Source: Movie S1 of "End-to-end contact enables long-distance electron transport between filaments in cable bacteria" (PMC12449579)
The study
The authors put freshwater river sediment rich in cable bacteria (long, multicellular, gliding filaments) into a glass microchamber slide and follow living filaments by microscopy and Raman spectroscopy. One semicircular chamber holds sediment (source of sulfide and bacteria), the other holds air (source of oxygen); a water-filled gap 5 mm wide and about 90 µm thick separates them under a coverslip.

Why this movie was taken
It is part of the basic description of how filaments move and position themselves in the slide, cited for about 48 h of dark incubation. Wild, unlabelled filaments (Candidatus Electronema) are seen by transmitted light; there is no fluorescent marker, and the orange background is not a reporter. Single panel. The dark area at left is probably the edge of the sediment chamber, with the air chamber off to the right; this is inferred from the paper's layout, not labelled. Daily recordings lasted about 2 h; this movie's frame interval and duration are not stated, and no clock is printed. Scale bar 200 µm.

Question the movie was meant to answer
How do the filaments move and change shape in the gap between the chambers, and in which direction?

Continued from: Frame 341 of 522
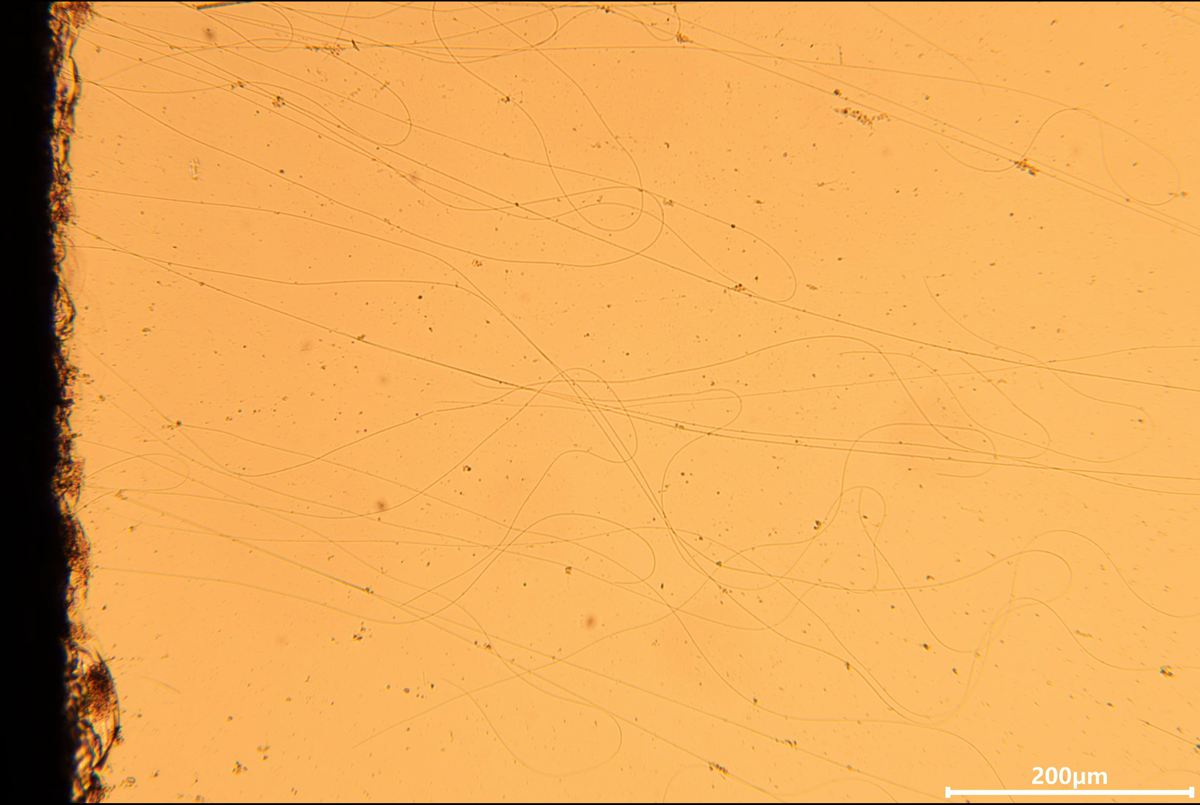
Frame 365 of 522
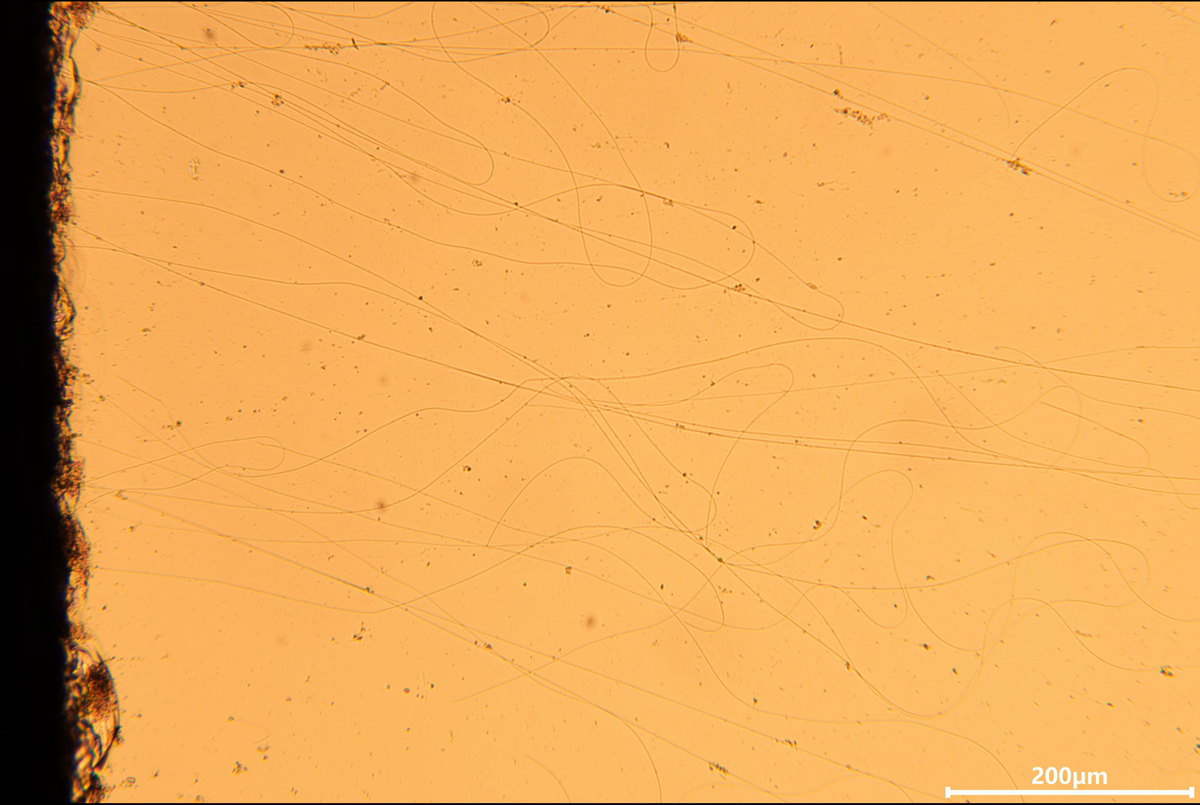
The filaments keep gliding outward, with rear ends following: two loose ends in the lower half of the gap slide roughly 80 to 90 µm along paths their chains already occupied. At the mid-height sediment edge another end appears to have pulled free, now about 40 µm out, with its filament bending around a debris particle. Bends mostly gain 45 to 80 µm. The short free filament covers about 85 µm as it bends into a hook, matching its long neighbours without any contact with the sediment. Its own cells therefore probably make the thrust, since nearby debris stays put.

Slack is redistributed rather than simply removed. The small curl inside the upper group of loops grows into a deep loop running about 45 µm parallel to the edge, probably because filament arrives faster than the bend can move outward. In mid-gap, a tight hook instead opens into a broad S-curve.

Near the upper outer straight filaments, a debris clump shifts several micrometres back toward the sediment while an arched filament slides past. Contact probably moved it, and the opposite directions again argue against outward flow carrying the filaments.

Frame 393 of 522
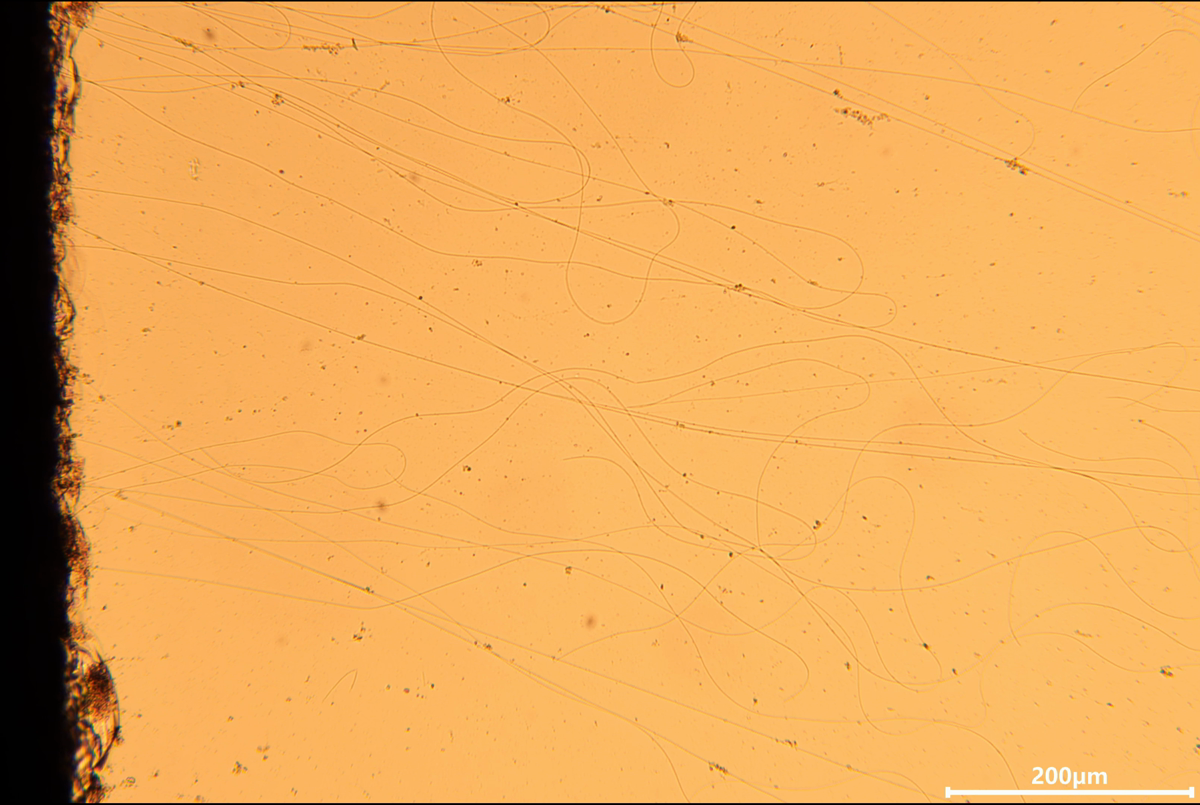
The exposed filaments keep gliding outward with their loose rear ends in tow. At mid-height, the end that had just pulled free slides roughly 95 µm along its own bent path, straightens past the debris particle it curved around, and keeps to the track of the long filament ahead of it. The hairpin it crosses there is a separate filament: its bend gains about 100 µm while both its arms still reach the sediment, so both ends may still be feeding in from there. In mid-gap, another loose end climbs roughly 90 µm along its arch, and the rest of the arch barely shifts, again fitting lengthwise gliding.

Thrust still does not translate evenly into progress. In the upper group two bends gain about 80 to 90 µm and a third about 45 µm, while the deep loop grows about 30 µm parallel to the edge, probably still collecting slack. Two small loops at the upper edge hardly move, perhaps because their cells adhere or their arms' thrusts balance.

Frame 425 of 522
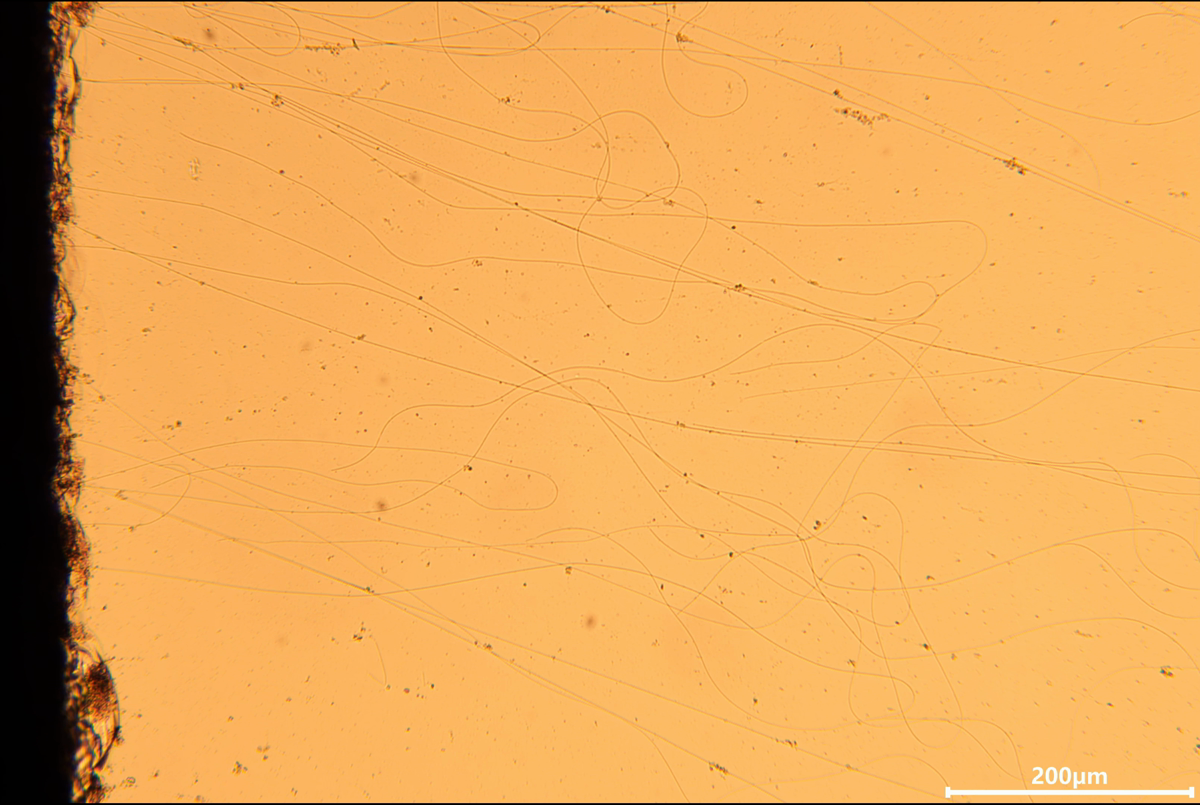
The exposed filaments keep gliding outward, and much stored slack is now being drawn out. In mid-gap, an S-shaped stretch opens within the first part of the interval into a long, nearly straight diagonal. Because it sweeps sideways to do so, it is probably under tension from parts advancing ahead rather than following a fixed track. Nearby, a filament sharpens to a kink, then relaxes into a smooth wave. It probably snagged on debris or the surface and slipped free, storing strain only briefly.

Another loose end instead slides roughly 90 µm along its own curve, so both modes of movement persist side by side.

Progress stays uneven. The mid-height hairpin gains about 120 µm and the leading upper bend about 100 µm, but the bend just below it only about 35 µm. The deep loop stops growing along the edge and instead widens about 20 µm outward, perhaps as incoming filament redistributes around it. Near the sediment, a small loop has grown to roughly 90 µm out, so recruitment continues.

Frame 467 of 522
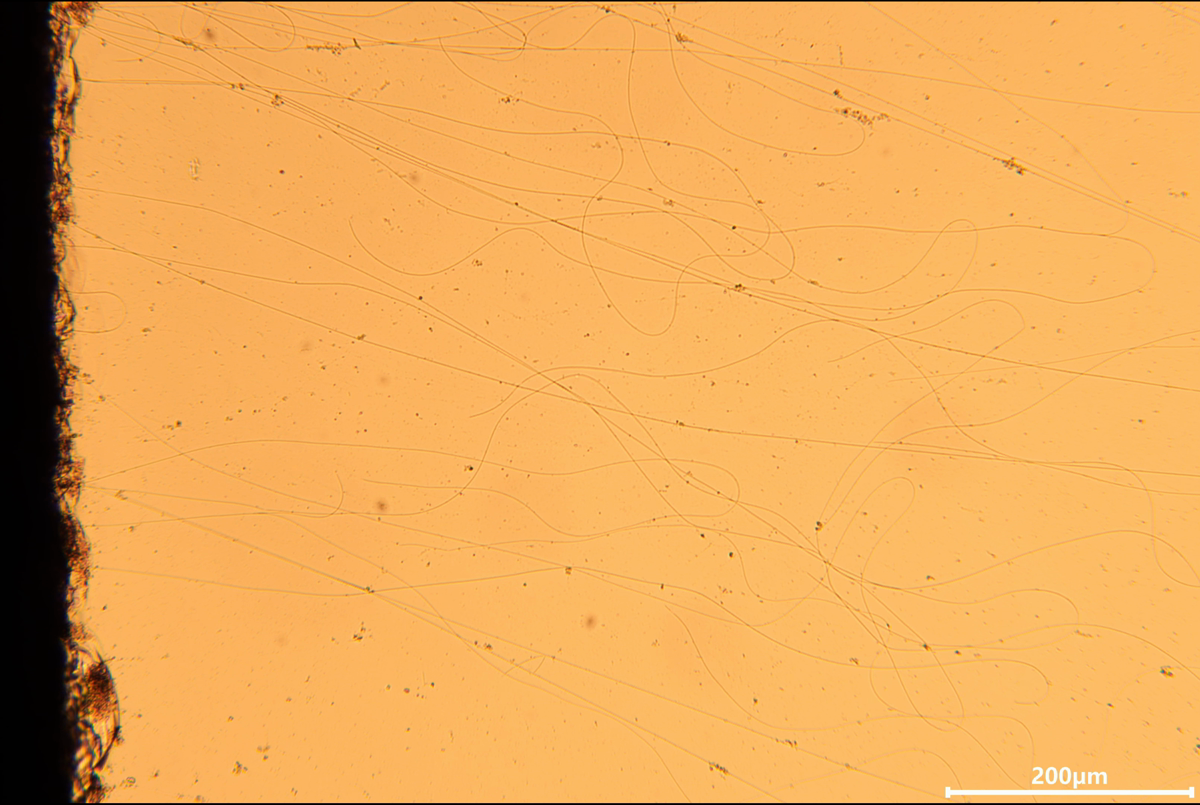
The exposed filaments keep gliding outward, and the mid-height hairpin now bears on whether both arms move. Its bend gains about 145 µm steadily while its loose rear end, if I follow it correctly, slides about 170 µm. One arm rolling past a still one would need nearly twice the bend's distance, so probably both arms glide outward here. The bend also leaves behind a trough that stays in place while the trailing arm slides through it, again suggesting surface contact or slime holds the path.

In the upper group the deep loop narrows and lengthens only about 10 µm along the edge, while the bend beside it gains about 95 µm and its outer shoulder is drawn outward. Slack is probably being pulled from the loop. The leading upper bend covers about 135 µm.

Recruitment continues: a new loop at the upper-middle edge already reaches about 45 µm out, and an older small loop gains roughly 120 µm.

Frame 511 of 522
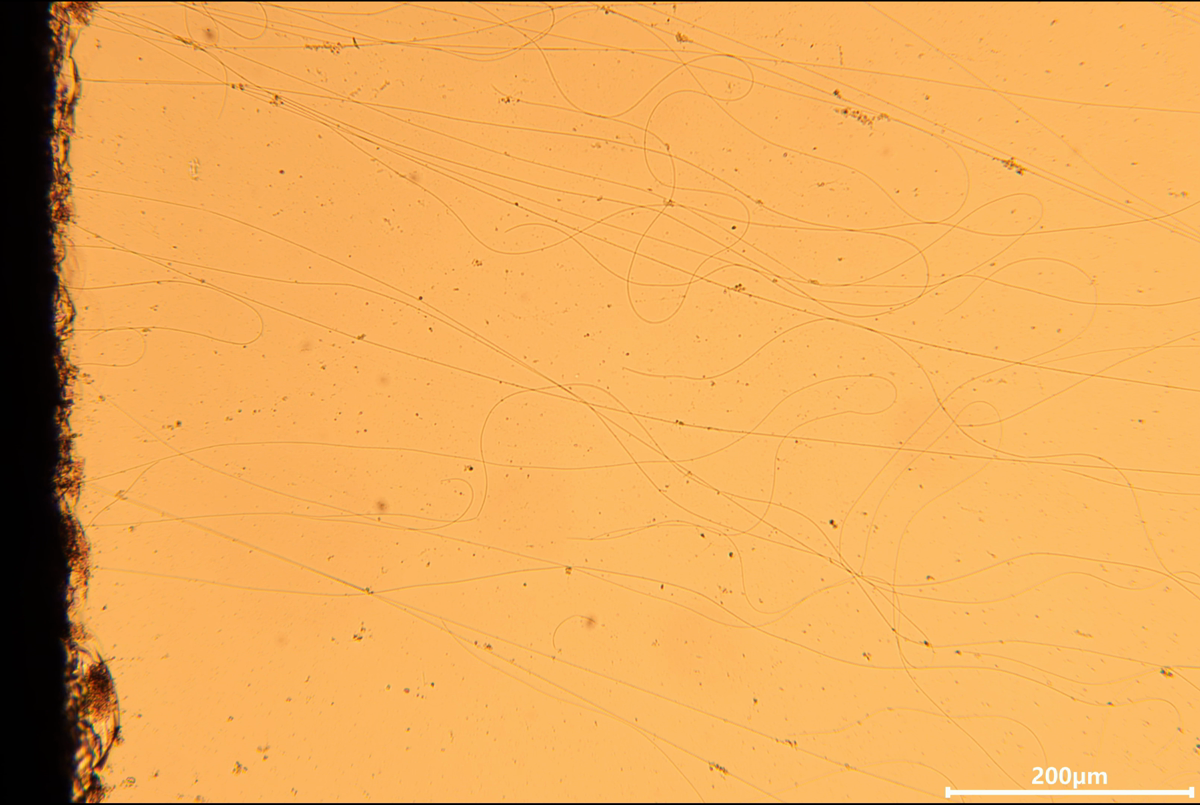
The filaments keep gliding outward, and the mid-height hairpin shows how a diverted bend can recover. Its bend first buckles, folding about 65 µm parallel to the sediment edge with little outward gain; then it swings back and advances, about 125 µm outward overall. The dent left on its trailing arm hardly shifts once formed, again suggesting surface contact or slime holds it. Buckling probably redirects thrust without stopping it.

In the upper group, two bends gain about 85 and 105 µm. The deep loop narrows and is dragged about 35 µm outward rather than growing along the edge, so tension from ahead is probably reclaiming slack, although its outer part folds into a new wave.

The loose end on the mid-gap arch slides roughly 130 µm along its own curve, consistent with lengthwise gliding. The short free filament, now in mid-gap, instead turns about and gains little ground. Near the sediment, one small loop gains about 110 µm and a new one reaches about 60 µm out, while another filament emerges tip first, nearly straight, and already reaches about 70 µm. Recruitment therefore persists and does not require a bend to lead. Gliding toward presumed oxygen thus continues, but why some bends deviate remains unresolved.

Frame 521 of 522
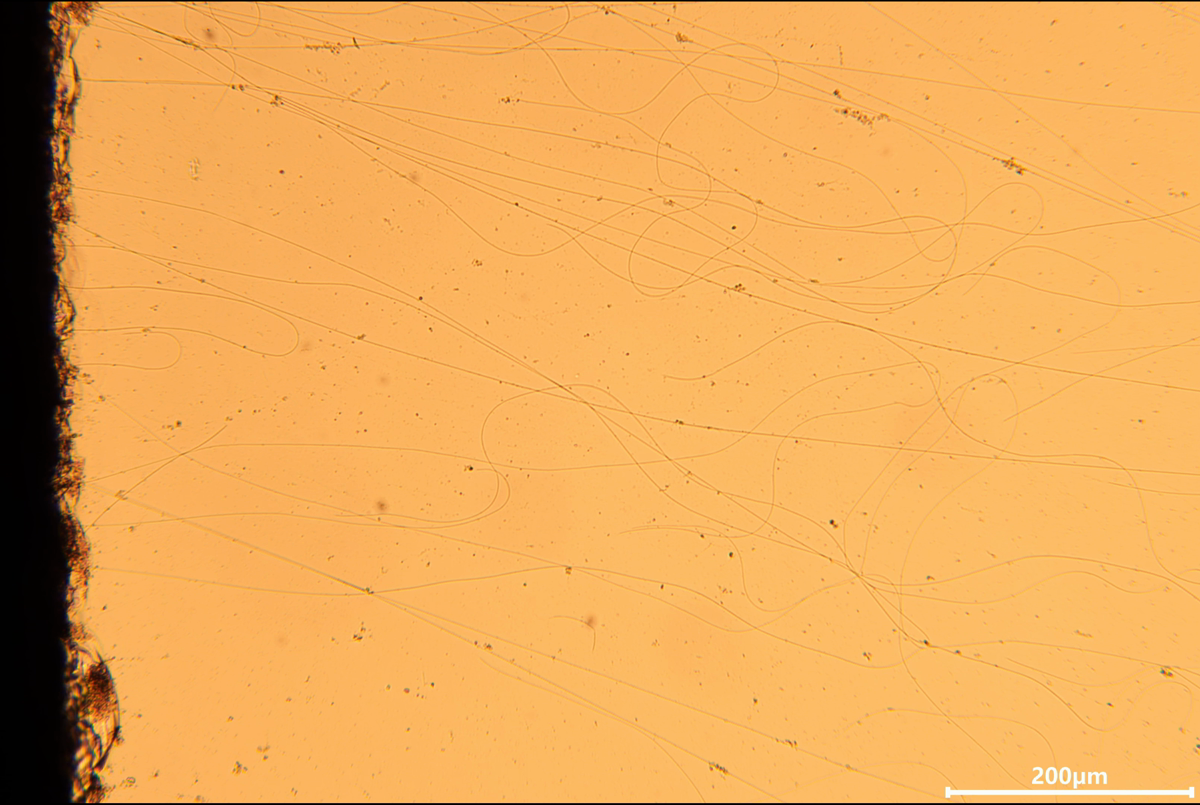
The filaments are still gliding outward, and one recently emerged loop near the sediment shows that both of its arms take part. Its loose end moves about 25 µm while its bend gains about 29 µm; had one arm rolled past a still one, the end would have needed nearly twice the bend's distance. The other arm is therefore also feeding out of the sediment at a similar rate. So in this young loop, cells in both arms probably drive opposite ends of the chain toward the bend.

The filament emerging tip first extends its straight tip by about 65 µm in the same ten frames, roughly twice as far as that bend. Filaments can thus lead with an end as well as a bend; whether exposed cells pull or buried cells push this tip cannot be seen.

Slack continues to shift. The deep loop retracts about 20 µm along the edge, probably drawn out by tension from ahead, while a broad bend farther out in the same group folds into a tight curl, as in buckling. The mid-gap arch's loose end slides about 30 µm along its own curve.

Movement remains biased toward the presumed oxygen side to the end. Without oxygen measurements, whether cells sense that direction remains unresolved.

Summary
Cable bacteria filaments are chains of cells that, in other work, carry electrons from sulfide-oxidising cells to oxygen-reducing cells [PMC7071850]. Gliding lets a filament place itself between these two resources. No clock is printed, so times are frame numbers. At frame 1, straight filaments, hairpins and free-ended hooks, with large bends 270–500 µm out, already extend from the sediment. By frame 51 the three largest bends have gained about 80–175 µm, while straight neighbours and debris barely move. From frame 109 some bends turn sideways or become sinuous, probably because filament arrives faster than the bend can advance. Rear ends leave the sediment at frames 51–253, including those of nearly straight filaments, revealing lengthwise gliding. New loops keep emerging bend first (frames 213, 341, 467 and 511), but a short free filament (frame 341) and a long one (frames 511–521) emerge end first. Meanwhile, curls and waves store slack and later open (frames 283–341 and 425), so buckling is reversible. At frame 521 filaments still glide outward, leaving a tangle across the gap.

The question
Filaments move away from the sediment, toward the presumed air side. Many emerge as hairpins and advance bend first; others slide lengthwise, visible only when an end is in view, and at least one long filament leads with its tip. They bend, buckle, curl and straighten again, and loose ends trail behind. The movie answers clearly for shape change and net direction: frames 1 and 51 show the direction, frames 109 and 283–425 the shape changes, and frame 521 its persistence. Some bends stall or turn sideways, and one near-edge loop is drawn back and closes up (frames 51–175), but no general retreat follows. It answers only partly whether movement is directed by oxygen: neither oxygen nor the air chamber is seen, speed is unknown, and simple dispersal from crowded sediment could also give outward bias.

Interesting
1. A bend and the loose end behind it often advance at similar rates: in a hooked filament by frame 51, in the mid-height hairpin (frames 425–467) and in a young loop (frames 511–521). Both arms therefore glide toward the bend, and cells in one chain may drive in opposite directions. Confidence is moderate; another hairpin (frames 213–253) fits mostly one moving arm, and a short tip could be dragged. Test: track marks on each arm, or cut the bend by laser and see whether both halves continue outward.

2. Some waves stay in place while filament slides through them (frames 253, 393, 467), but others are carried along (frames 283–341). Slime or local adhesion may set a path that tension can break. Confidence in the pattern is moderate, in the cause low. Test: stain slime and image surface contact.

3. Whole rear ends leave the sediment (frames 51–253), and a free filament only about 40–55 µm long crosses to mid-gap (frames 341–511). Its movement probably needs only local thrust, though it could be another filamentous species. Freed filaments may live on diffusing sulfide, or temporarily give it up while seeking oxygen. The exit is fairly certain, the meaning is not. Test: combine microsensors with Raman readings of cytochrome redox state along freed filaments.

